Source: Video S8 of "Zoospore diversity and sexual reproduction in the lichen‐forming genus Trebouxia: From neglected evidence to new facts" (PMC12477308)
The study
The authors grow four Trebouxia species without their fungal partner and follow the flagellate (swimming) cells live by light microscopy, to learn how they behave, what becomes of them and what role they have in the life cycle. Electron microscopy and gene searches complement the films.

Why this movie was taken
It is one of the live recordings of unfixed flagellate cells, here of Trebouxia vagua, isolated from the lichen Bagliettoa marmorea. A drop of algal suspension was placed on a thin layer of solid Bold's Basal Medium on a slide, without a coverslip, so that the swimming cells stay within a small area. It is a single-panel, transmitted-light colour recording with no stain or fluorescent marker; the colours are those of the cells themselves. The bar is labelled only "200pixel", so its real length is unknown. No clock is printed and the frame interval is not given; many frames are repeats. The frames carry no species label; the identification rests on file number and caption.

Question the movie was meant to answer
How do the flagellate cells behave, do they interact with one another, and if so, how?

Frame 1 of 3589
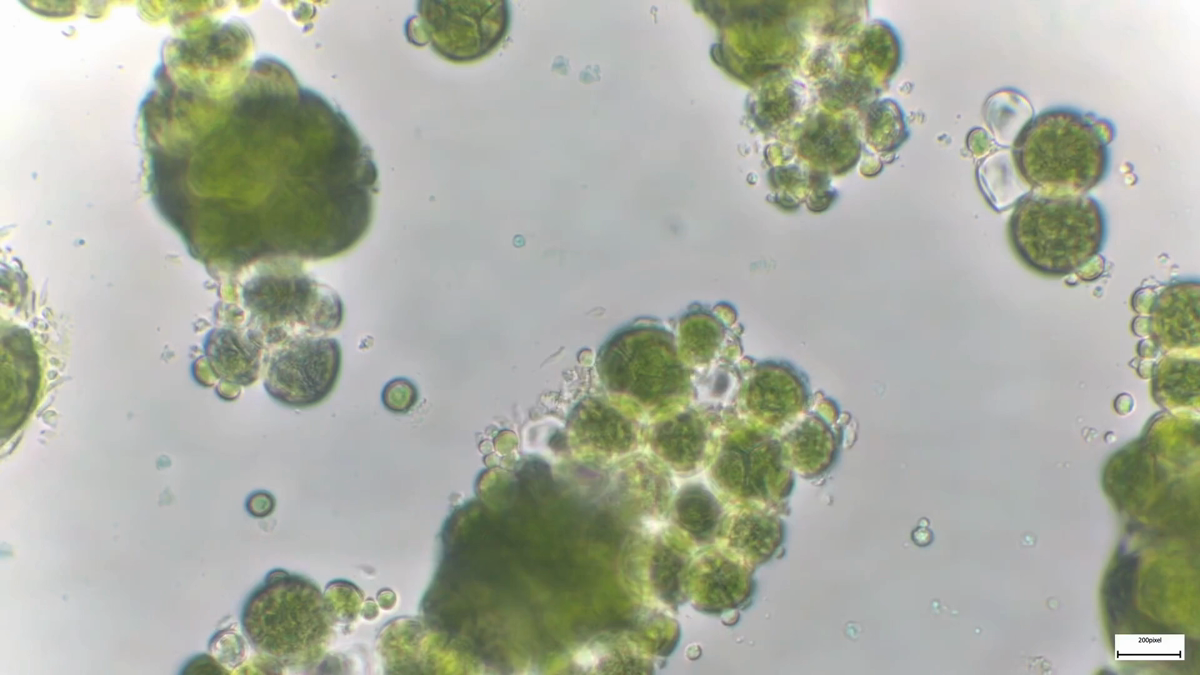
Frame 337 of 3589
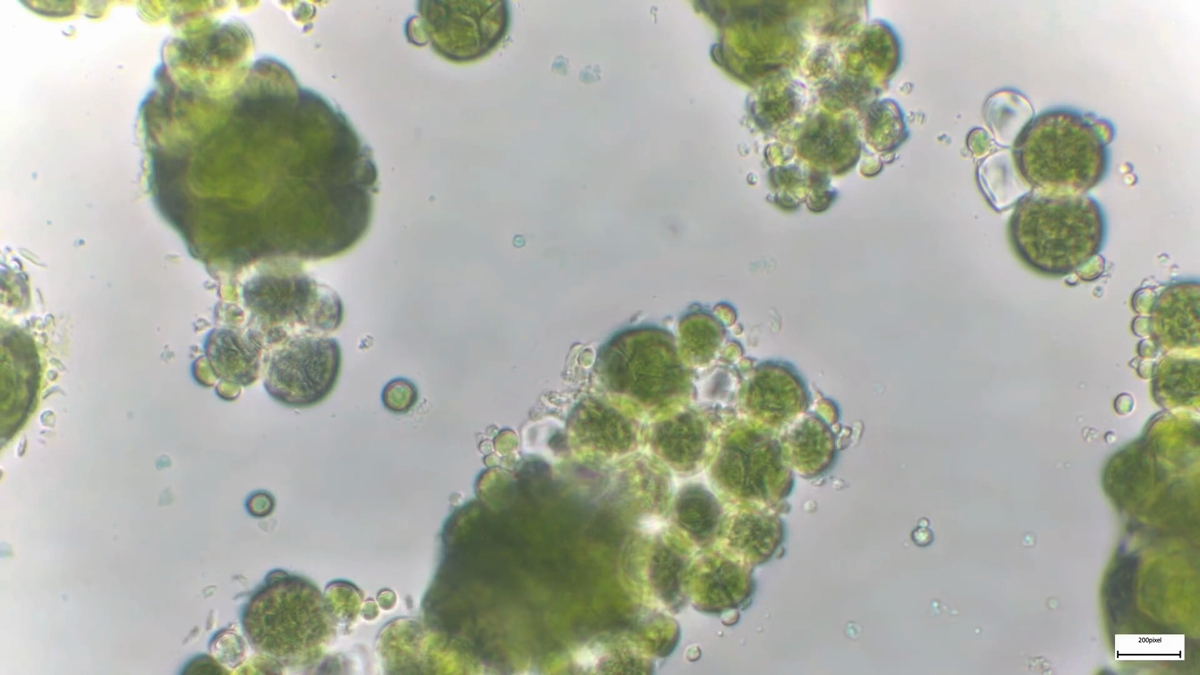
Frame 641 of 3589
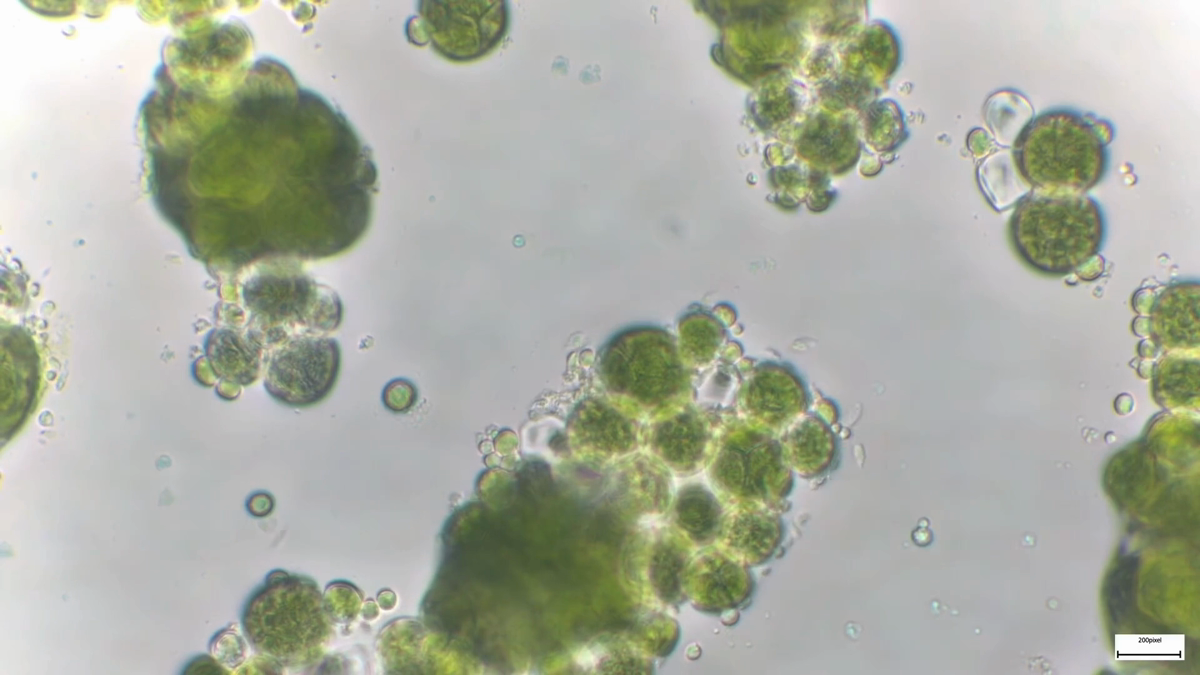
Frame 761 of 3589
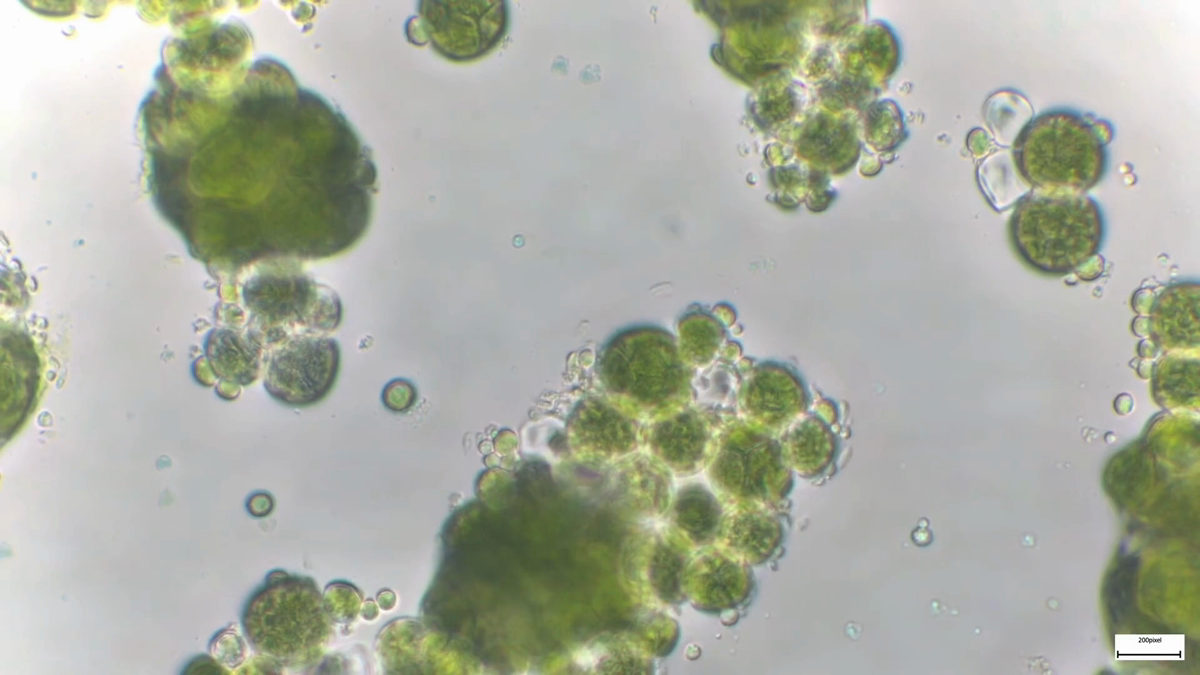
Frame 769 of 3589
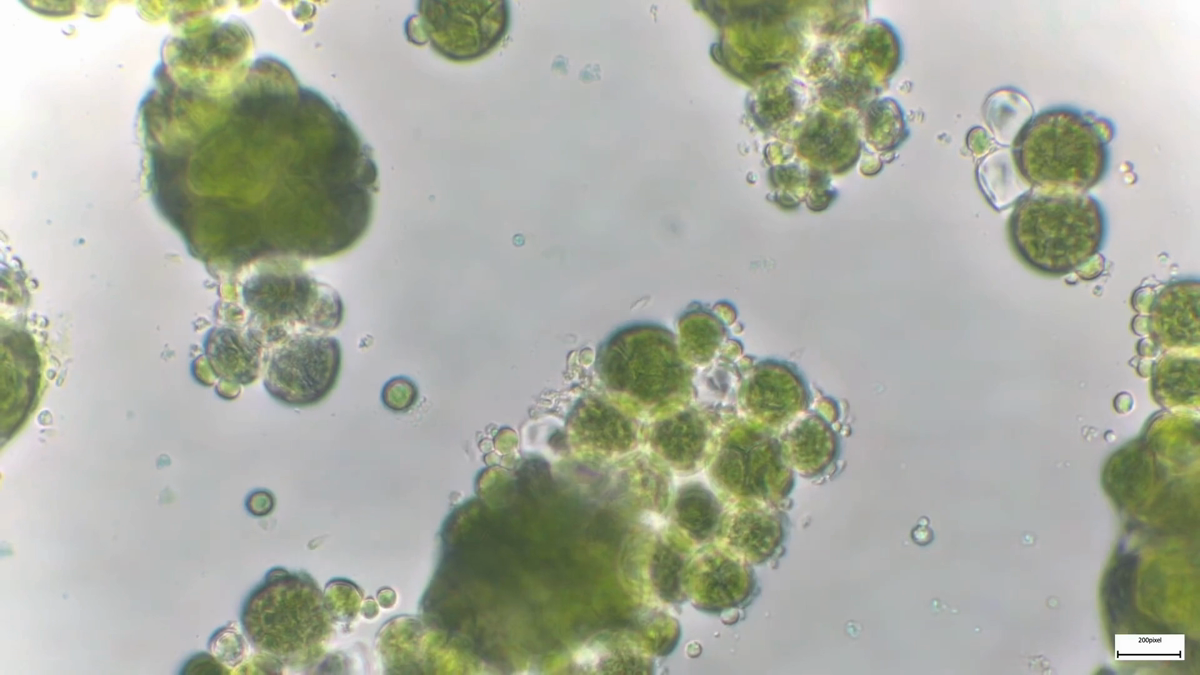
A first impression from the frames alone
Flagellates crowd some clumps and almost ignore others. Seen: slender cells recur around the central clump and border cell, and visit the lower-left clump, but are almost absent around the upper-left clump, the upper-right clump and the paired large cells, although the paired cells have empty-looking envelopes too. Swimmers often lie a body length or more off the wall. Inference: a cue from certain cells, incomplete dispersal from an earlier release, or a deeper rim of liquid could each produce this. Having a wall or an empty envelope nearby is clearly not enough.

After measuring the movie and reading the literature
Swimming algae stay in zones around some clumps
In one film of a lichen alga on wet agar, swimming cells keep inside a sharp-edged zone around some clumps and none were detected at four of seven measured clumps, probably (water depth was not measured) because they cannot leave the small pool of water that holds them.

On a thin layer of agar, clumps of Trebouxia vagua lie side by side, and slender swimming cells circle some of them while others have none. The first reader's observation holds, and is sharper than described. In 588 usable frames there were 7985 moving detections around the joined central and lower-left clumps and 1431 around the left border cell. At 4 of 7 measured bodies there were none: the upper-left clump, the upper-right clump, the paired cells with empty envelopes and a single cell at the top. A right-edge clump had 30, of unknown origin.

The swimmers do not thin out gradually. An edge drawn from half the kept frames predicted the other half, with occupancy falling from 2.2% just inside to practically nothing 4 px outside. The edge moved little between thirds of the film, except by 22 px in one of 12 directions, and it bridges the notch between the central and lower-left clumps, which share one zone. A few detections on open ground in frames 2425-2497 remain unresolved.

A meniscus of water around a clump would give such a zone. In S8 this is inferred: no water line is convincingly visible and depth was never measured. Other films support it. In S1 rim lines surround the clumps and single cells in view, and one burst of swimmers stays within its own rim, though short of it in places. In S2, of the same species, swimmers reach the neighbour whose rim appears joined: motion rises to 6.0% of pixels there, while three isolated bodies stay at zero from frame 200 on. Sparse motion also reaches a lower clump, whose connection was not checked. In S5, another species, no rims are visible and swimmers roam widely.

The best account is that water geometry limits how far cells go, and place of release decides which pools hold swimmers. Attraction to particular cells fits the hard edge poorly, but a cue within a pool, or a gel envelope, is not excluded. Joining two pools with added medium would test the idea.

The authors say that the agar restricts the zoospores' area, at the scale of the microscope field; their Fig. 1 shows rims without comment. For bacteria, swimming inside droplets around aggregates and confinement to connected water are established. This is a new case of a known kind, partly a product of the method. Its worth is a caution: crowding and apparent preference in S8 may reflect pools rather than choice. Any effect on mating is untested.

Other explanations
1. Attraction to certain cells (chemical cue): about 10%. For: only some clumps have swimmers; in S1 they stop short of parts of the rim. Against: a cue should give a graded fall-off with strays, not a 4-8 px edge; in S2 swimmers fill the ground around a clump that did not release them. A cue acting within a pool is not excluded, and no cue test was done.
2. Incomplete dispersal from a recent release with no barrier: about 5% alone. For: only some zones have swimmers, so origin should matter. Against: the halo edge does not spread between thirds of the film. As the reason for which pool is filled it is part of the best explanation.
3. Gel or mucilage envelope holding the swimmers: about 8%. For: the paper describes a gelatinous sheath round zoospore clusters at release, and S8 shows no water line. Against: swimmers move freely in the halo; S1 rims occur round single cells and S2 rims appear to merge as menisci do.
4. Focus or detection artefact: about 2%. Against: the same detector is silent at quiet clumps that look sharp and finds cells at the active ones in the same frames.

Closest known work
PMC6824842 (passages opened), nearest: microdroplets form around bacterial aggregates by capillary pinning and deliquescence, larger round larger aggregates, and some cells swim confined in the droplet. Same: the clump holds a pool with captive swimmers. Differs: bacteria, drying, survival as the question.
PMC4725831 (passages opened): flagellate bacteria on wet rough ceramic disperse only within connected water; thin films stop them by capillary pinning and leave isolated micropools. Differs: bacteria, ceramic, controlled water potential.
PMC12835649 (passages opened): the authors' later protocol; movement is 'spatially confined', the agar layer 'prevents liquid spreading'. Same system; no per-clump pools in the passages read.
PMC9476585 (abstract only): liquid films support bacterial dispersal on devices.
Left as new: the same kind of confinement in swimming cells of a green alga, resolved clump by clump. No algal example appeared in four searches, which does not prove absence.

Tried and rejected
First full-registration script returned no output; redone. Unregistered occupancy gave false signal on every cell edge. Optical rim in the S8 mean image: not convincing. In the looser band measure the upper-left clump gave 0.02-0.05% at 40-60 px and 0.04% at 2-10 px; with blob size, jump frames and the central halo excluded it gave 0. Upper-right patch: still cells in the frames viewed, rare movers by detection. Speed not given: no clock, no real scale. Turning at the edge not measured.

